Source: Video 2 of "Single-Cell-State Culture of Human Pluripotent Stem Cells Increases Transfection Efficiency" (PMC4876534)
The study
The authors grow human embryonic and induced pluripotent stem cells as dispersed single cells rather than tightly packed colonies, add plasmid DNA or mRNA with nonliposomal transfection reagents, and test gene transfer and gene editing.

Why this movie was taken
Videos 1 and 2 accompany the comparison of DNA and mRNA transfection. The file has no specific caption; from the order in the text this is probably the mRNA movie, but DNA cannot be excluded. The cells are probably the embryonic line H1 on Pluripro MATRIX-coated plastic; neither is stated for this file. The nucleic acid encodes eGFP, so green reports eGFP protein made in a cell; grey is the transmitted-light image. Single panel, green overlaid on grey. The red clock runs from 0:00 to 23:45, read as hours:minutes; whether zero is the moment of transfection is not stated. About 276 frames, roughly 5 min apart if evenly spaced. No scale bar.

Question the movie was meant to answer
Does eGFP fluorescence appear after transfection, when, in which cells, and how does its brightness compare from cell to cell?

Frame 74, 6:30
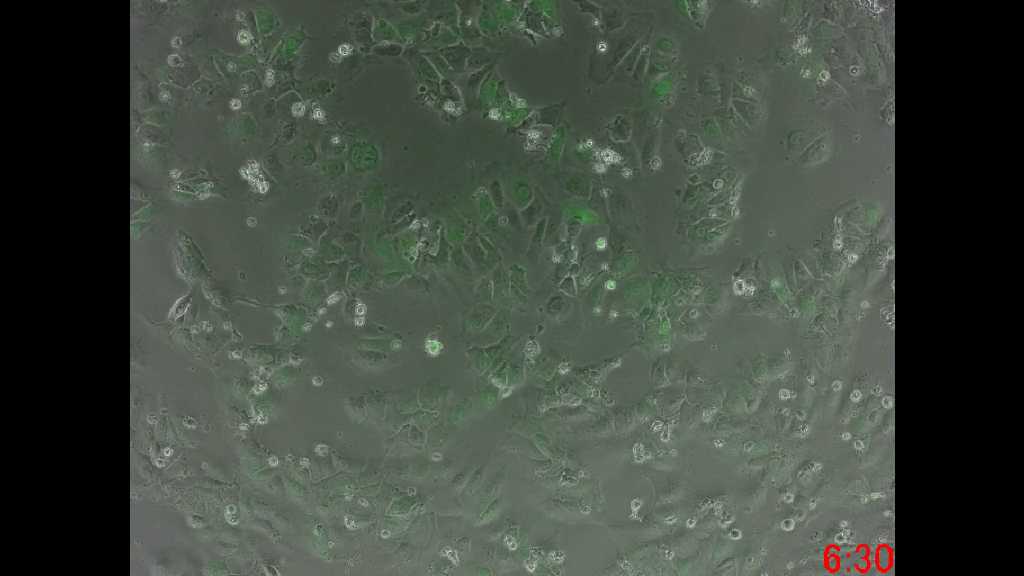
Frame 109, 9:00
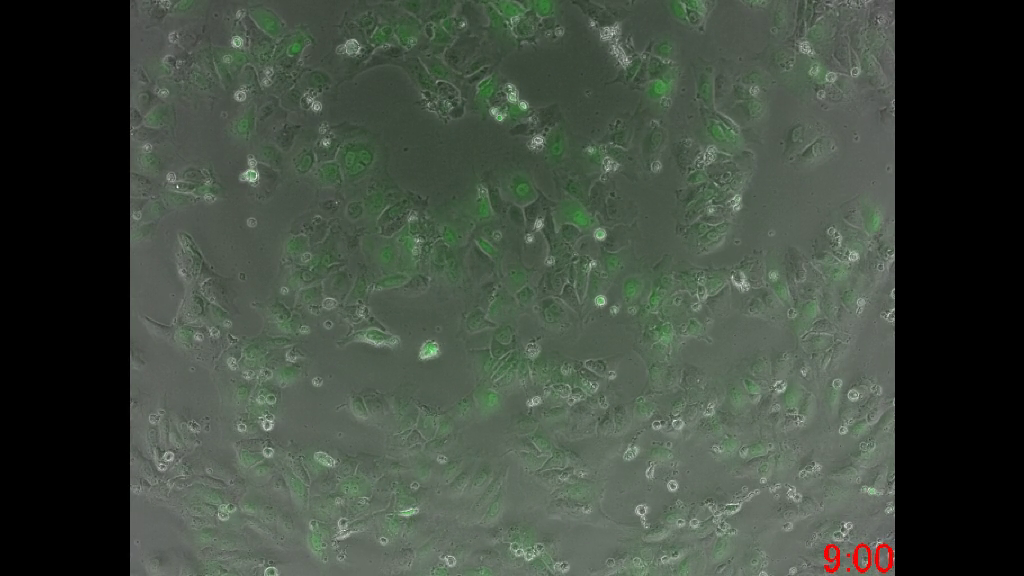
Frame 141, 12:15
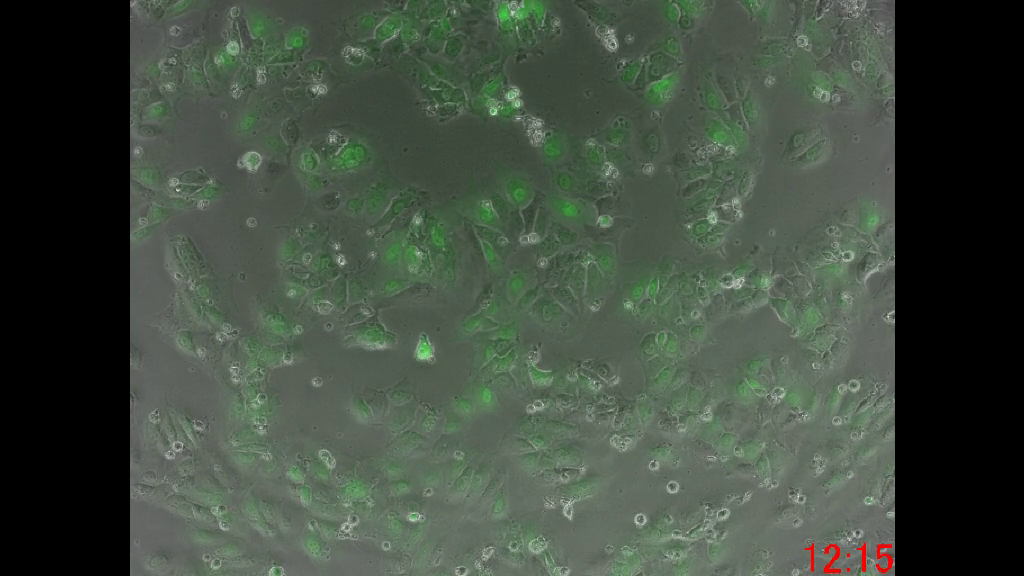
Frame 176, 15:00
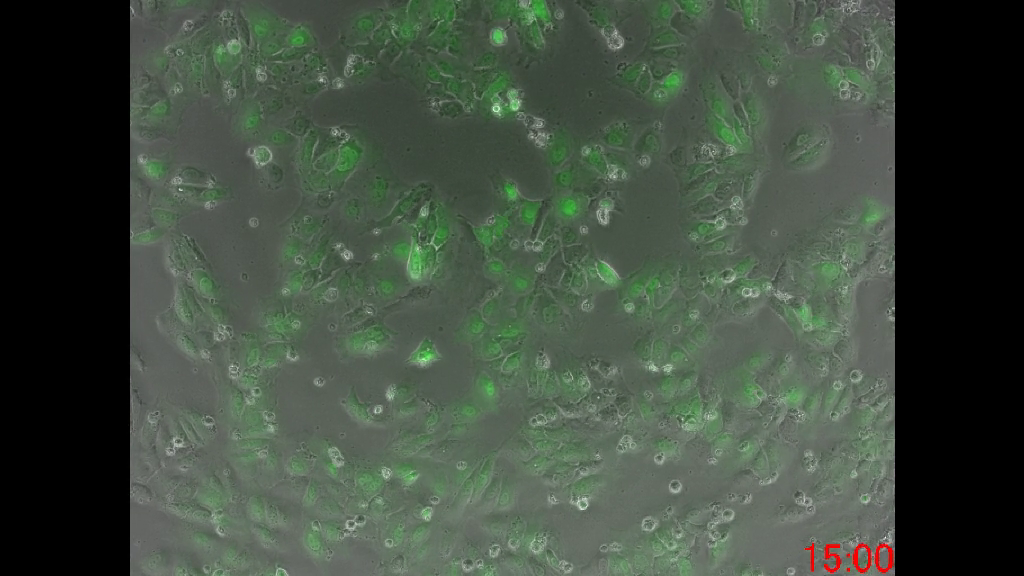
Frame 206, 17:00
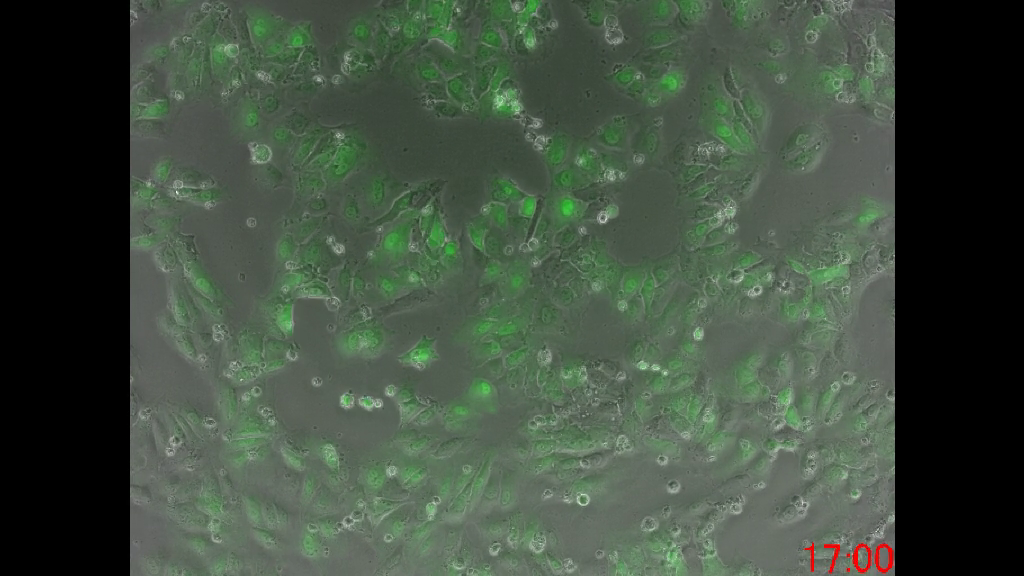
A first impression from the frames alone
EGFP accumulation is nearly linear, then stops fairly sharply at about 16:30. The notes record a steady rise to about 16:30 and little net change afterward. Simple template decay from the start would bend the curve gradually; a straight rise followed by a break suggests that effective template stayed nearly constant, perhaps because endosomes kept releasing it, and then supply fell. A shift in translation, or detector or display saturation, could also do it. The break overlaps a run of visible divisions. Division shares protein between daughters without removing it from the field, so dilution alone should not stop a field total. The movie measures protein only, so the cause is inference.

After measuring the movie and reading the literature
Green signal levels off without a shared break
In stem cells probably given messenger RNA for a green protein, the glow climbs, slows from about 9–12 hours and levels off near 20 hours; a shared sharp stop at 16:30 is not supported, and ordinary delivery and decay can explain the curve.

The claim is that eGFP accumulates in a straight line and stops fairly sharply at 16:30, implying that template supply stayed constant and then failed. What cannot be tested comes first: the movie shows protein brightness only, as display images, in one field. Cause needs mRNA measurement, destabilised eGFP, wash-off and raw data.

The plateau is real. The movie holds 96 distinct images at 15-minute steps. Total green carries a whole-field background that fluctuates with cell-free patches at r = 0.98. Uncorrected, the total is flat from 12:00, jumps to 16:30 and flattens. Corrected, the rate is greatest at 8-12 h and then falls: 0.72, 0.58, 0.46, 0.21, 0.15, zero. All 12 of 12 tiles already slow at 12-16:15, and all 12 slow further after 16:30; 10 of 12 fit a smooth curve better than a sharp bend. A hinge of free width takes 2.9 h (2.3-5.0), while an injected sharp break is recovered as under 0.6 h. A kink at 16:30 adds nothing significant to a smooth curve (p = 0.34 and 0.39).

Tracks of 73 bright spots agree. The smooth curve wins in 25 of 73; synthetic smooth tracks give 28, synthetic breaks at 16:30 give 10. Only 10 of 73 have their best break at 16-17 h, against 38 expected of a shared break. These are not lineages, and scattered single-cell stops remain possible.

Some measurements go the other way. The best sharp break of the corrected trace is at 16:30, and the rate does halve there. Within 12-20 h a hinge near 17 h fits slightly better than a cubic (0.092 v 0.098). Two tiles favour a bend at 17-18 h. A fitted break of the uncorrected trace falls at 19:30, so background is a probable, not a proven, source of the abrupt look.

Standard kinetics suffice. Spread release with published decay rates gives a residual of 0.125, against 0.164 for constant template stopped abruptly. Constant template with faster protein loss fits equally, and published analysis shows the two decays are interchangeable. Adding a stop at 18.6 h improves the fit to 0.094; I would not read biology into it, but a mild late fall is not excluded.

Video 1 has no such arrest but nears display saturation and is probably DNA, so it is no test. The paper plots no time course. The rise and levelling of eGFP after mRNA transfection are known from single cells. That this movie is mRNA is inferred.

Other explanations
1. Constant template, then abrupt failure of supply shared by the field at 16:30 (first reader). For: slope halves there; hinge slightly better in 12-20 h. Against: rms 0.164, slowing in 12 of 12 tiles beforehand, 10 of 73 tracks with a best hinge at 16-17 h where 38 were expected, kink p 0.34-0.39. About 5%.
2. Abrupt look made by background. For: the uncorrected 1.34 to 0.10 change shrinks to 0.46 to 0.21. Against: a fitted sharp break of the uncorrected trace falls at 19:30, not 16:30. A likely contributor to what was read by eye (about 60%), not a cause of the plateau.
3. Ordinary decay plus an extra late fall in synthesis. For: a stop at about 18.6 h improves the fit (0.094, BIC -421). Against: extra parameters, background change at 20:00 with 5-15% leak, cell loss untracked. About 12%.
4. Separate, abrupt stops in single cells at scattered times, averaged into a smooth curve. Hinge preference in 48 of 73 tracks matches smooth synthetics (45 of 73), so no support, but noisy tracks cannot exclude it.
5. Display saturation: against, though capping at 20 levels moves the break to 14:45.
6. Bleaching: not tested; could be part of the protein-loss term.
7. Division: shares protein without removing it (established knowledge); not measured.

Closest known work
Nearest: PMC4169511 (opened by passages), a model fitted to single-cell GFP after mRNA lipoplex transfection: spread onset, rise, then decline as mRNA and GFP decay. Same shape, and its rates fit this trace; differs in carrier and in being single-cell. Left as new: only that a field of probably mRNA-transfected human pluripotent cells follows it, from one movie.
PMC11919499 (opened by passages): eGFP trajectories over 30 h in A549/HuH7 with the same kind of model.
PMC9110294 (opened by passages): mRNA and protein decay constants are interchangeable in the basic ODE model.
PMC6145106 (opened by passages): mCherry mRNA in dendritic cells; start 1 h, maximum 4 h, drop after 48 h.
PMC3975882 (opened by passages): eGFP mRNA on days 1-3; too coarse for shape.

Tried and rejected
Raw green totals and thresholded area (follow background). Single-onset decay (rms 0.21). Logistic and Gompertz (0.14-0.16, better than the break). Halves of the field with their own cell-free patches: same decline. Over-correcting leak by 5-20% keeps or moves the best break to 15:00. Bright-spot tracks: nearest-peak linking within 8 px, not lineages, too noisy one by one, used only against synthetic controls.

